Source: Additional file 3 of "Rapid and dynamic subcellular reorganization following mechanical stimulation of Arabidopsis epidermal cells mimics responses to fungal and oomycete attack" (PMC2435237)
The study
The authors gently touch the surface of living Arabidopsis thaliana cotyledon epidermal cells with a fine microneedle and film GFP-tagged cell components, to test whether physical pressure, such as a pathogen might exert, affects the inside of the cell.

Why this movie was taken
It is one of the recordings of actin in touched cells. The plants express hTalin-GFP, which labels actin microfilaments (green). The needle is tungsten (tip 1–2 µm); it blocks the view of what lies behind it, and its tip is marked by a vertical line of reflected light. Each image is a confocal projection of six optical sections through the cortical cytoplasm under the outer cell wall, mostly 20–25 s apart. The movie starts just before contact and ends 28 min later; playback is about 150 times real time. Single panel; no clock or scale bar is visible in the frames supplied.

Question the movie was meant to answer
Does the arrangement of actin change after the needle touches the cell, and if so when, where and how?

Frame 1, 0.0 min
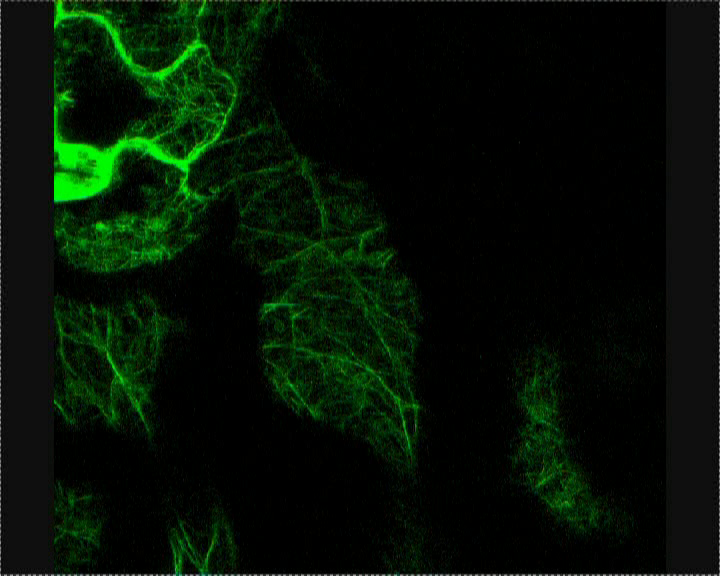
We are looking at the outer epidermis of a living Arabidopsis cotyledon. Each of its cells presses a thin layer of cytoplasm against the wall around a large vacuole. hTalin-GFP binds actin filaments, so the signal shows the cortical cytoskeleton under the outer wall. In plant cells generally, thick actin bundles act as tracks along which myosins drive streaming of organelles and vesicles, while finer filaments turn over within seconds to minutes. In cells attacked by powdery mildew, actin forms a patch around the penetration site and then radial bundles anchored to it (PMC9531028). The needle asks whether pressure alone, without a pathogen's chemistry, can trigger such a focus.

The actin looks undisturbed so far. In the large central cell, long bundles cross in different directions over a faint mesh, and several of them meet at one small star in the upper part of the cell. No dense patch lies there, so this is probably an ordinary crossing of tracks, but it shows that a few converging bundles do not by themselves indicate touch. A smaller neighbouring cell has a denser mesh and strongly labelled margins. The saturated body beside it is probably a cytoplasm-rich cell, perhaps of the stomatal lineage, rather than a touch response. Dark gaps between cells probably lie where the curved surface leaves the shallow sections, so they need not lack actin. I cannot identify the needle tip, which fits a pre-contact baseline.

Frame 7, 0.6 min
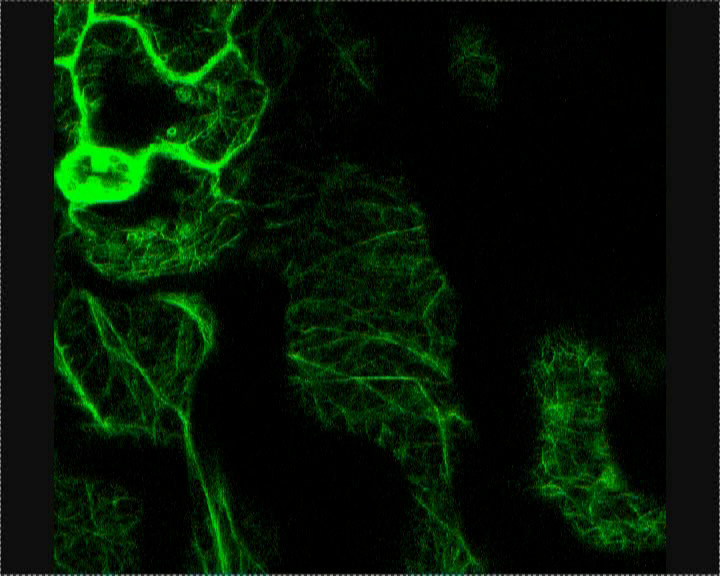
The epidermis has been displaced, and its cortical actin shows no focused response yet. All the cells move sideways together in one step between 0.4 and 0.6 min, keeping their spacing. This fits the leaf or stage moving, perhaps as the needle is brought in, better than one cell being dented; I still cannot identify the tip.

The imaged depth probably changed too, since neighbouring cells show more of their cortex, including long bundles running into a narrow arm of the lower cell. These bundles need not be newly assembled.

In the large central cell, the crossing bundles have given way to more transverse ones over a persisting mesh. Myosin-driven sliding and filament turnover could do this within tens of seconds, but the depth change could contribute. No bundles converge on one point.

The brightly labelled body is now a complete oval with internal structure, supporting a stomatal-lineage identity, possibly a young guard-cell pair. Small rings in the cell above it may be actin around organelles.

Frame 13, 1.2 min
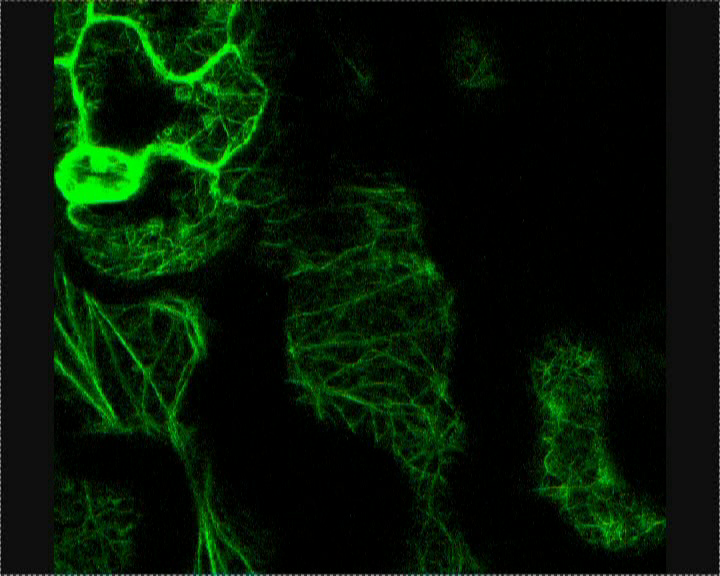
The cortical actin is remodelling in several cells at once, which looks like ordinary turnover rather than a response aimed at a touch site. The cells now hold their positions, so this rearrangement is harder to blame on tissue movement, although a small focus change remains possible.

In the large central cell, the straight transverse bundle and its bent continuation have been replaced within about half a minute by a branched network, densest toward the cell's narrowing lower end. Filaments probably slid, unbundled and re-bundled there, as happens in unstimulated plant epidermis. Some bundles meet near this end and others at the side margin, but no single focus dominates; whether either junction persists will matter. In the upper part of the same cell, actin is hardly detectable within a broad oval area. The approaching needle probably shades it already, or the wall there has dropped out of the shallow sections; local disassembly is less likely. The tip itself is still not visible.

The lobed cell below the bright oval changes just as much: its thick curved bundle opens into separate strands, and more long bundles appear on its far side. In the cell on the opposite flank, actin now outlines a rounded clearing, perhaps around an organelle.

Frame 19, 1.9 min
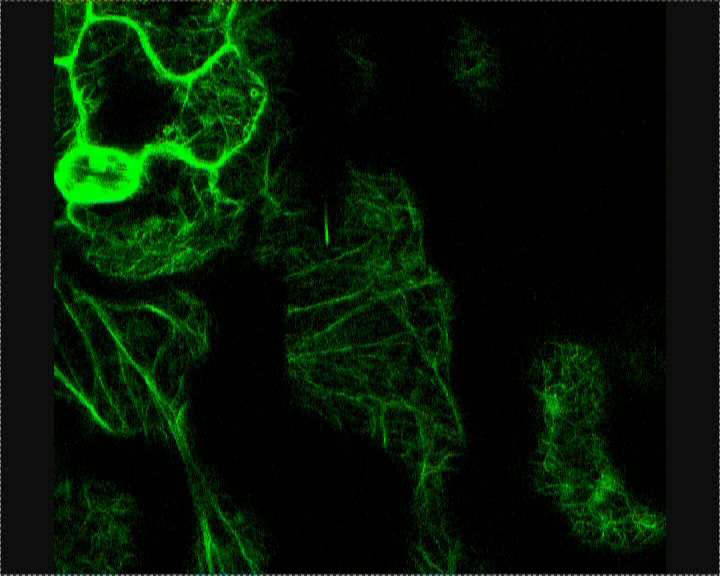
The needle has reached the epidermis, but cortical actin has not yet focused beneath it. The reflected-light line marking the tip now stands over the upper shoulder of the large central cell, near its boundary with the neighbour. Actin filaments that crossed just above the tip are no longer seen, probably because the shaft blocks the view rather than because they disassembled. I cannot tell whether the tip is already pressing on the wall. If it is, the cell has had well under a minute to respond.

The central cell keeps remodelling away from the tip. The dense junction in its lower end has loosened into sparser bundles, so it was transient. The side-margin junction persists as a fan of bundles, but it lies well below the tip, where the cell drops out of view, so I doubt it is a touch response. The untouched lobed cell changes as much, its curved band thinning while a thick bundle runs into its arm, which supports ordinary turnover.

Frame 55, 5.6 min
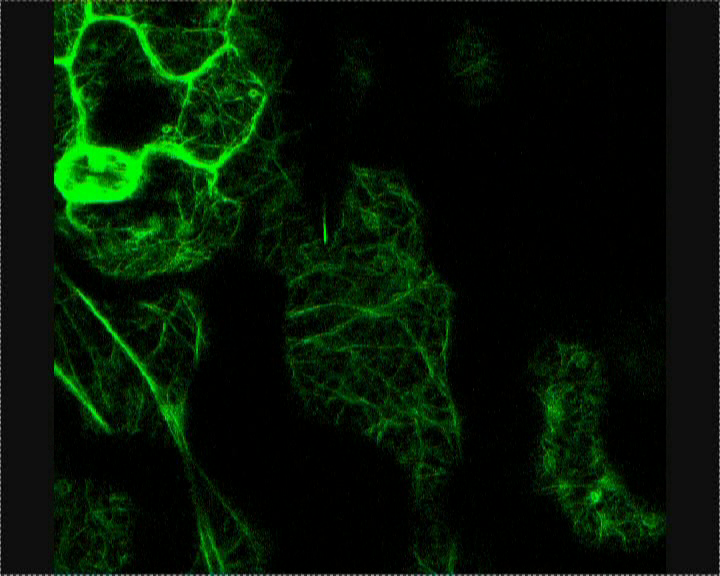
Nearly four minutes after the tip came into view, the central cell still shows no clear actin focus at the needle, and its remodelling looks general. The tip stays in place throughout, and hTalin-GFP just below it stays close to the cell's average. The straight oblique bundle there gives way late in the interval to shorter, curved filaments. This could be an early local response, but the side-margin fan also largely disperses by 5.6 min, which supports the earlier doubt that the fan was a touch response.

Farther down, the cell keeps its long tracks. Two bundles from the near margin merge mid-cell and continue along the far side toward the lower corner, while a finer mesh fills the space beneath them. Transport routes are therefore being shifted and thinned rather than dismantled.

A small rounded patch appears beside the tip in the upper lobe by 4.3 min and stays there. It could be the start of aggregation, or actin around an organelle, and similar patches occur in untouched cells.

The lobed cell loses many side strands while keeping a few thick bundles, probably through bundling and turnover. With cells remodelling differently, only a persistent gathering at the tip would point to touch.

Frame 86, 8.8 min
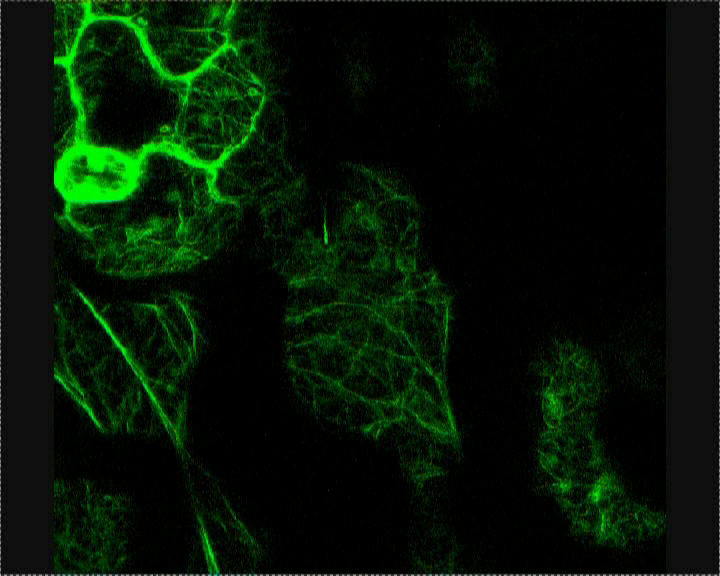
The touched cell shows its first faint, local gathering of actin at the needle, as haze and short filaments rather than a radial focus. From 6.8 min fine signal thickens just below and beside the tip, and at 7.4 to 8.0 min a small dense spot touches it. The hTalin-GFP signal there rises from about the cell's average to 1.4 times that average at 8.0 min, while untouched cells do not brighten. By 8.8 min the spot has softened into haze. This could be new filaments nucleated beneath the pressed wall or fragmented older ones, but it is faint and needs to persist.

The rounded body in the upper lobe stays in place throughout, showing at times a ring with a paler centre, and two similar bodies become distinct on the far flank of the tip by about 8.0 min. They are probably stationary organelles wrapped in actin rather than growing aggregates. Small chloroplasts, which Arabidopsis pavement cells contain (PMC8137707), are one possibility.

Farther from the tip, long bundles meet mid-cell in a star that is clearest around 7.7 min and loosens by 8.8 min, probably through sliding and re-bundling. Long tracks still run to the lower side corner. The untouched lobed cell keeps its main bundle, though its strands in the arm thin.

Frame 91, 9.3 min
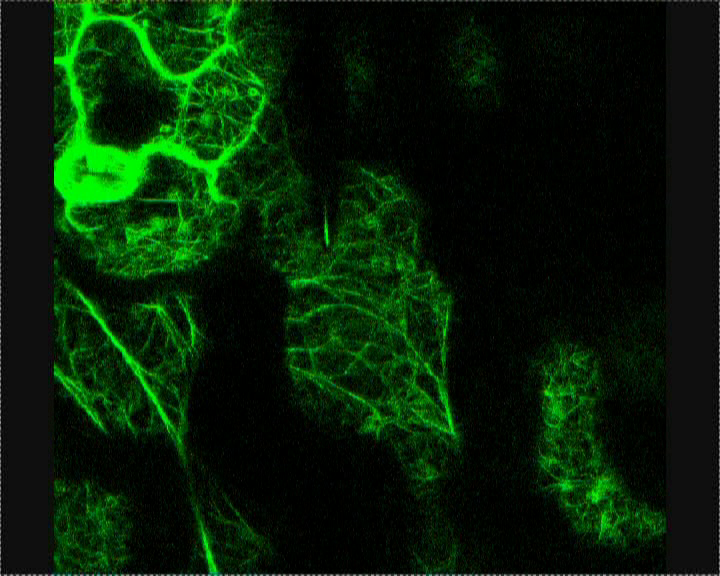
The signal rises in every cell at once by a similar factor, about 1.7, and the empty background rises too, so this step is a change in detector settings rather than actin assembly triggered by touch. At the tip the signal rises less, about 1.4 times, so the fine haze there has if anything weakened and the case for a local response is no stronger. Short, mostly transverse filaments are now easier to make out just below the tip, without converging on it.

Within the central cell, the main architecture holds. The long bundles still converge on the lower side corner, and the arched bundle across mid-cell keeps its course, so these tracks are stable over half a minute. The rounded body in the upper lobe and the pair on the far flank also keep their positions, which fits organelles held in the cortex by actin better than touch-induced aggregates.

The thin line that now spans the empty area beneath the bright oval is perfectly horizontal, so it is more likely a scanning streak than a newly formed actin track.

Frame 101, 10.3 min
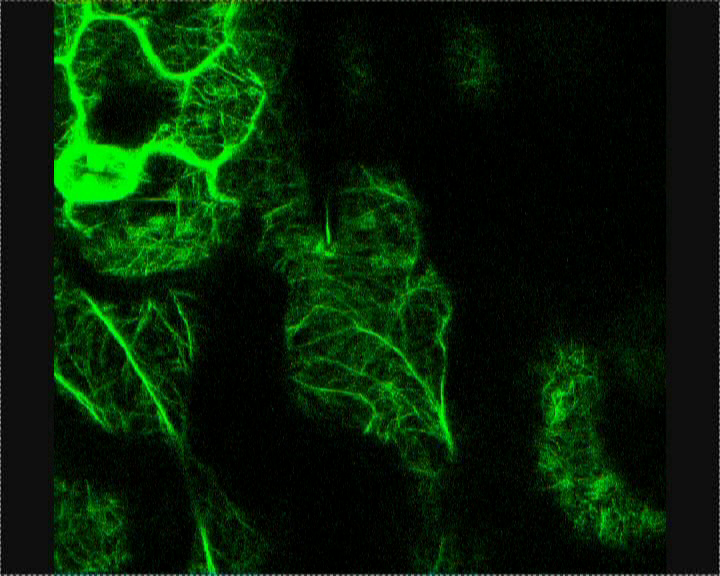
The touched cell now shows its strongest local gathering of actin so far: a dense hTalin-GFP patch directly at the needle tip. Only slight brightening is present through 10.0 min; at 10.3 min the signal there jumps from about 1.2 to 1.7 times the cell's average, while untouched cells do not brighten with it, so a gain change is unlikely. The smaller spot seen at 8.0 min lay at the same place, which makes a chance patch less likely. The new patch is wider than the reflected-light line, which favours labelled actin, although added reflection from a slightly shifted needle remains possible. If it is actin, filaments probably nucleated or were gathered beneath the pressed wall, as occurs under pathogen penetration sites. One time point cannot establish that, and no clear radial array has formed.

Around the tip, the bundle on the near flank just below it thins away, leaving fine, mostly transverse filaments, while short oblique strands appear on the adjoining shoulder. Mid-cell, cross-links between long bundles disappear by 9.8 min, yet the main tracks still converge on the lower side corner. The cell is therefore changing locally without dismantling its long-range tracks.

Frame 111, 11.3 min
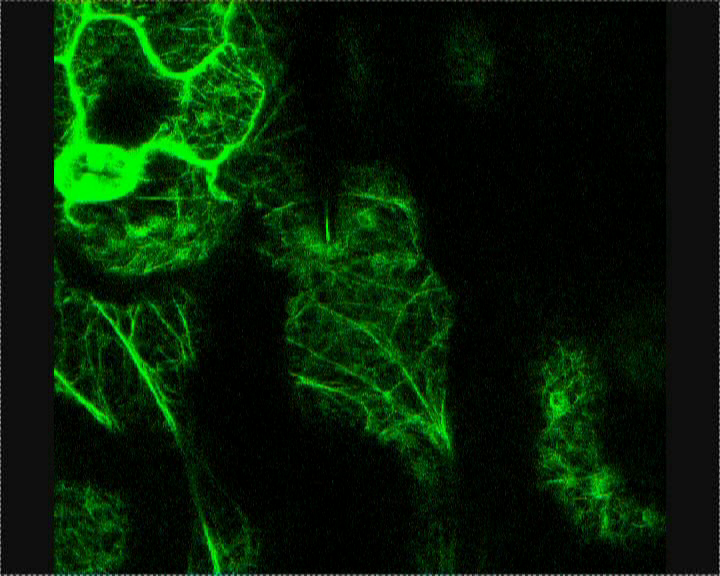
The actin gathering at the needle persists, at 1.6 to 1.8 times the cell's average, which strengthens the case for a local touch response, but it is becoming a cloud rather than a compact focus. The small dense patch of 10.3 min loosens by 10.8 min into diffuse hTalin-GFP signal below the tip and along its near flank, still there at 11.3 min. The compact part may have included reflection; the wider haze is more likely actin, probably fine filaments nucleating or gathering beneath the pressed wall. No radial array of bundles feeds it: oblique strands seen just below the tip at 10.8 min run past it and have faded by 11.3 min.

Mid-cell, the arched bundle weakens and straighter oblique ones lie in its place, still meeting at the lower side corner, so long-range tracks are rearranged rather than dismantled. In the distant untouched cell, a dense spot opens into a small ring, probably around an organelle, and a second, star-like patch stays where it has been since early in the recording. Lasting actin gatherings are therefore not touch-specific in themselves; the appearance of a new one at the tip is the stronger evidence.

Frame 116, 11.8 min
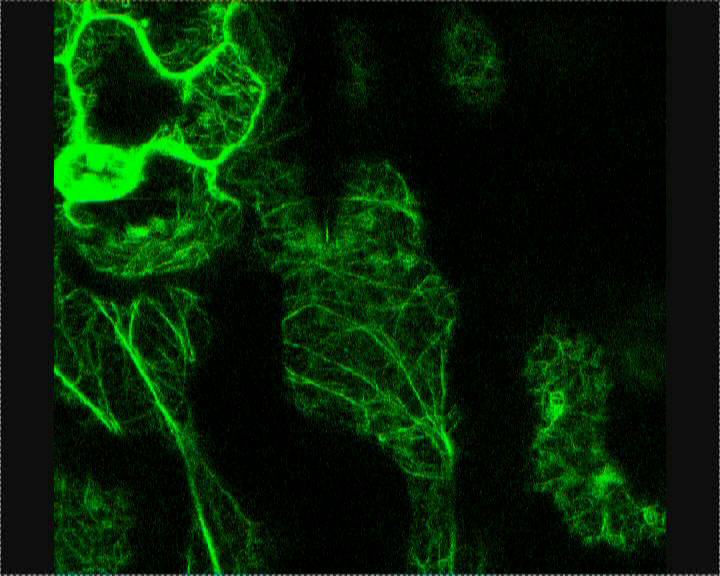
The actin haze at the needle survives a change in imaging depth, so it probably reflects a real local gathering. By 11.8 min every cell shows a wider stretch of cortex and the tip's reflected line shortens, which fits deeper sections or a slight tissue shift better than simultaneous assembly. The haze still lies below the tip and along its near flank, with fine, mostly transverse and oblique filaments running through it. Some pass close to the tip, but they do not form a clear radial array, and the signal is not obviously stronger than before.

The deeper view explains the bundles' meeting point at the lower side corner: they gather where the central cell narrows into an arm, and a bundle continues along the arm's margin. They are therefore probably transport tracks funnelled by cell shape rather than a touch response. In the distant untouched cell, the ring and dense patch persist, so lasting actin gatherings also occur without touch; the location at the tip matters more than persistence alone.

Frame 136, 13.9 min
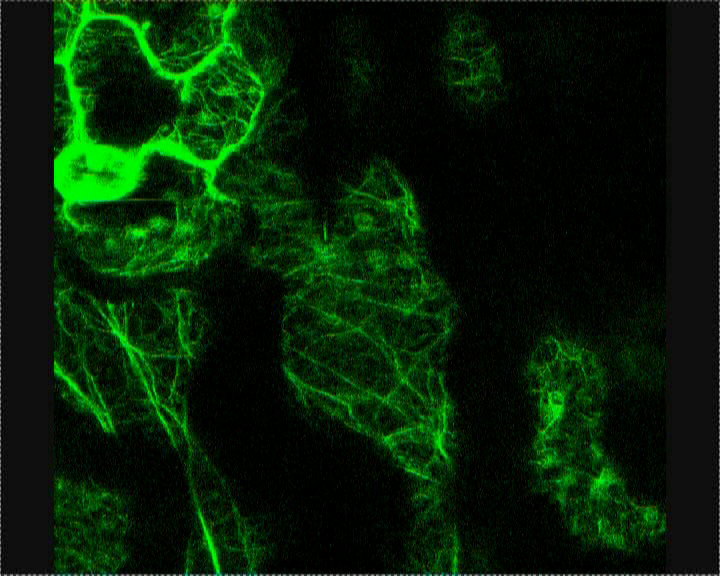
The touched cell is now focusing actin beneath the needle, after a brief thinning. From 12.4 to 12.9 min the haze falls to about 1.4 times the cell's average, its weakest since the dense patch formed, and fine transverse and oblique filaments can be seen crossing just below the tip, the closest yet to a radial array. The signal recovers by 13.6 min, and a compact hTalin-GFP patch with short projecting filaments lies directly under the tip at 13.9 min, at about twice the cell's average. This return to the same place strengthens the case for a local response, though reflection could add to the patch. Filaments are probably being nucleated or captured beneath the pressed wall while still turning over, so the focus fluctuates.

The rounded bodies on the far flank and in the upper lobe show clear rings, but they lie where similar bodies have lain for several minutes. They are probably stationary organelles wrapped in actin, so nothing here suggests that touch has recruited them.

Long tracks still run to the lower corner but spread into a looser network. The untouched lobed cell's main bundle also splits into strands, so that loosening is probably ordinary remodelling.

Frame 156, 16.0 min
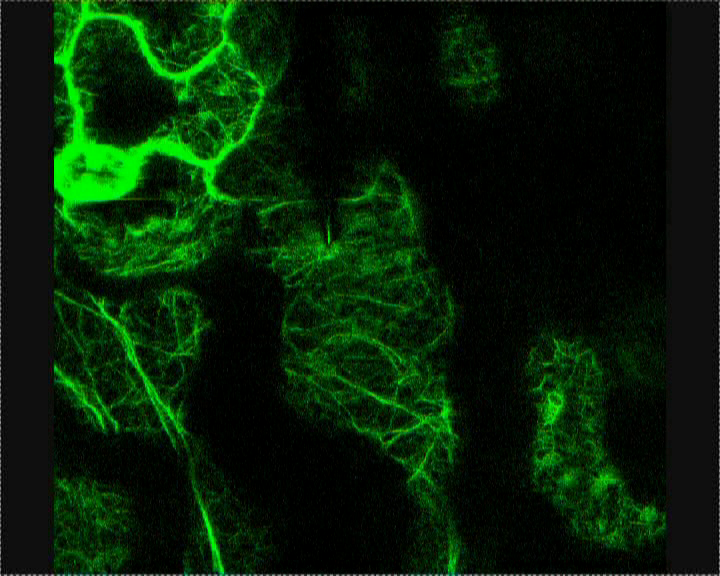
The touched cell keeps its actin focus under the needle throughout this interval, the longest continuous gathering there so far, at more than twice the cell's average signal, though its form keeps changing. The compact hTalin-GFP patch lasts to 14.6 min, broadens into a transverse band by 14.9 min, and is dense at the tip again by 16.0 min, with fine filaments spreading toward the near flank. Filaments are probably being added or captured beneath the pressed wall as others leave. The array is lopsided rather than fully radial, and some reflection may still contribute.

Just below the focus, arched transverse bundles form by 14.9 min and break into shorter strands by 16.0 min. They gather at the cell's near margin, not at the tip, so they may be passing tracks.

The rounded bodies become less distinct, the upper-lobe one being faint by 16.0 min, but none is seen to travel toward the tip. Their actin coat may be thinning, or the bodies may sink slightly below the imaged sections. Long tracks to the lower corner persist, while the untouched lobed cell also re-bundles and forms looping strands.

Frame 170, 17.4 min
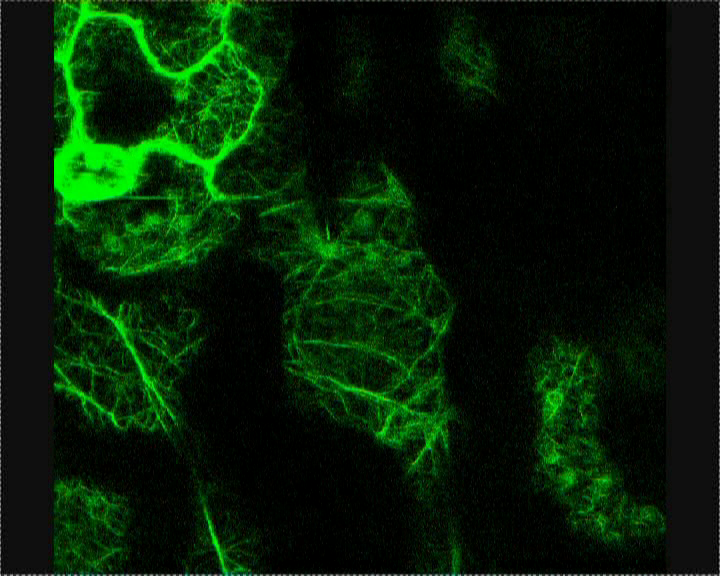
The touched cell rebuilds its actin focus under the needle into the clearest partly radial array so far. The focus is slightly weaker and hazier at 16.5 min, then short filaments meet at the tip by 16.7 to 17.2 min. At 17.4 min a dense hTalin-GFP patch sits there with strands spreading from it, mainly toward the near flank. The reflected line is dimmer while the patch is brighter, so reflection is less likely to explain it. Filaments are probably being nucleated or captured beneath the pressed wall while older ones leave.

The rounded bodies in the upper lobe and on the far flank sharpen again in nearly the same places as before. They are therefore probably stationary, actin-wrapped organelles whose coat or depth varies, not mobile ones arriving at the touch site, and the untouched cell beneath the bright oval shows similar bodies.

Mid-cell, the arched bundle gives way to a flatter transverse one, while the main oblique track persists. The untouched lobed cell also exchanges its looping strands for others, so this wider remodelling looks ordinary.

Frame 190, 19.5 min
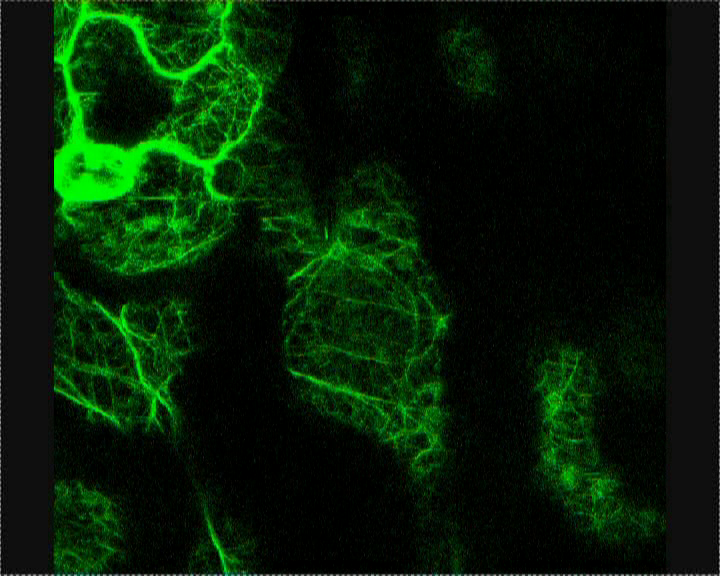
The touched cell now ties its focus under the needle to thick actin bundles, where earlier only short filaments and haze gathered. At 17.7 min the hTalin-GFP patch is still compact. By 18.1 min a long bundle runs from it to the near margin, and by 18.4 min it is thick. It thins by 19.1 min as a shorter bundle above it takes over, and by 19.5 min the patch is looser, with strands descending along both flanks from an apex just below the tip. Existing filaments were probably captured and bundled at the pressed site, which could make it a transport hub. Cargo delivery is not visible, however, and the dented wall might simply bend passing bundles there.

A second bright node, where several bundles meet, forms at the far side margin of the same cell by about 18 min and lasts through the interval. It lies well away from the needle, probably where tracks turn at the cell's edge, so converging bundles alone do not mark touch.

Mid-cell, transverse bundles thin while the main oblique track persists. The lower corner exchanges straight bundles for loops, and its arm fades, perhaps partly through focus. Untouched cells also rearrange, the lobed one branching its main bundle, but none redirects bundles toward the needle.

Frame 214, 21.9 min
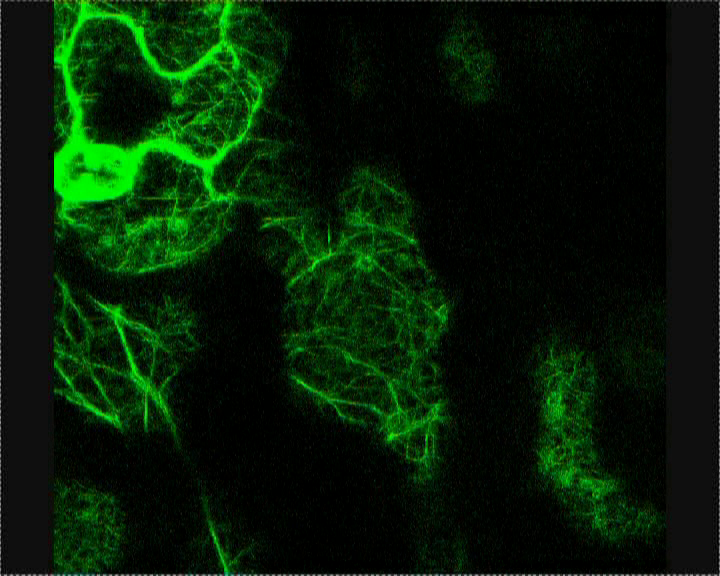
The touched cell loosens its actin focus under the needle, although the needle stays in place. Strands still meet at an apex just below the tip at 20.3 min, but the apex broadens by 20.7 min and no longer forms a compact patch by 21.1 min. By 21.9 min the near-margin bundle runs up beneath the tip into an arch. The signal beneath the tip nevertheless stays near 1.8 to 1.9 times the cell's average, so actin is being redistributed there rather than lost. Filaments are probably leaving or re-bundling faster than they are captured. A fixed dent should keep bending bundles the same way, so passive bending alone explains this poorly, unless pressure eased.

A small ring-like hTalin-GFP node brightens on the tip's far flank, close to where a rounded body has long been visible. It is therefore probably actin around that organelle, now with bundles attached, rather than part of the focus that moved away.

Mid-cell, finer mesh fills in, and the long-lasting oblique track thins, curves and splits after 21.1 min. Its branches meet a dense junction at the lower corner, where straight bundles replace loops. Untouched cells also re-bundle, so this wider remodelling is probably ordinary.

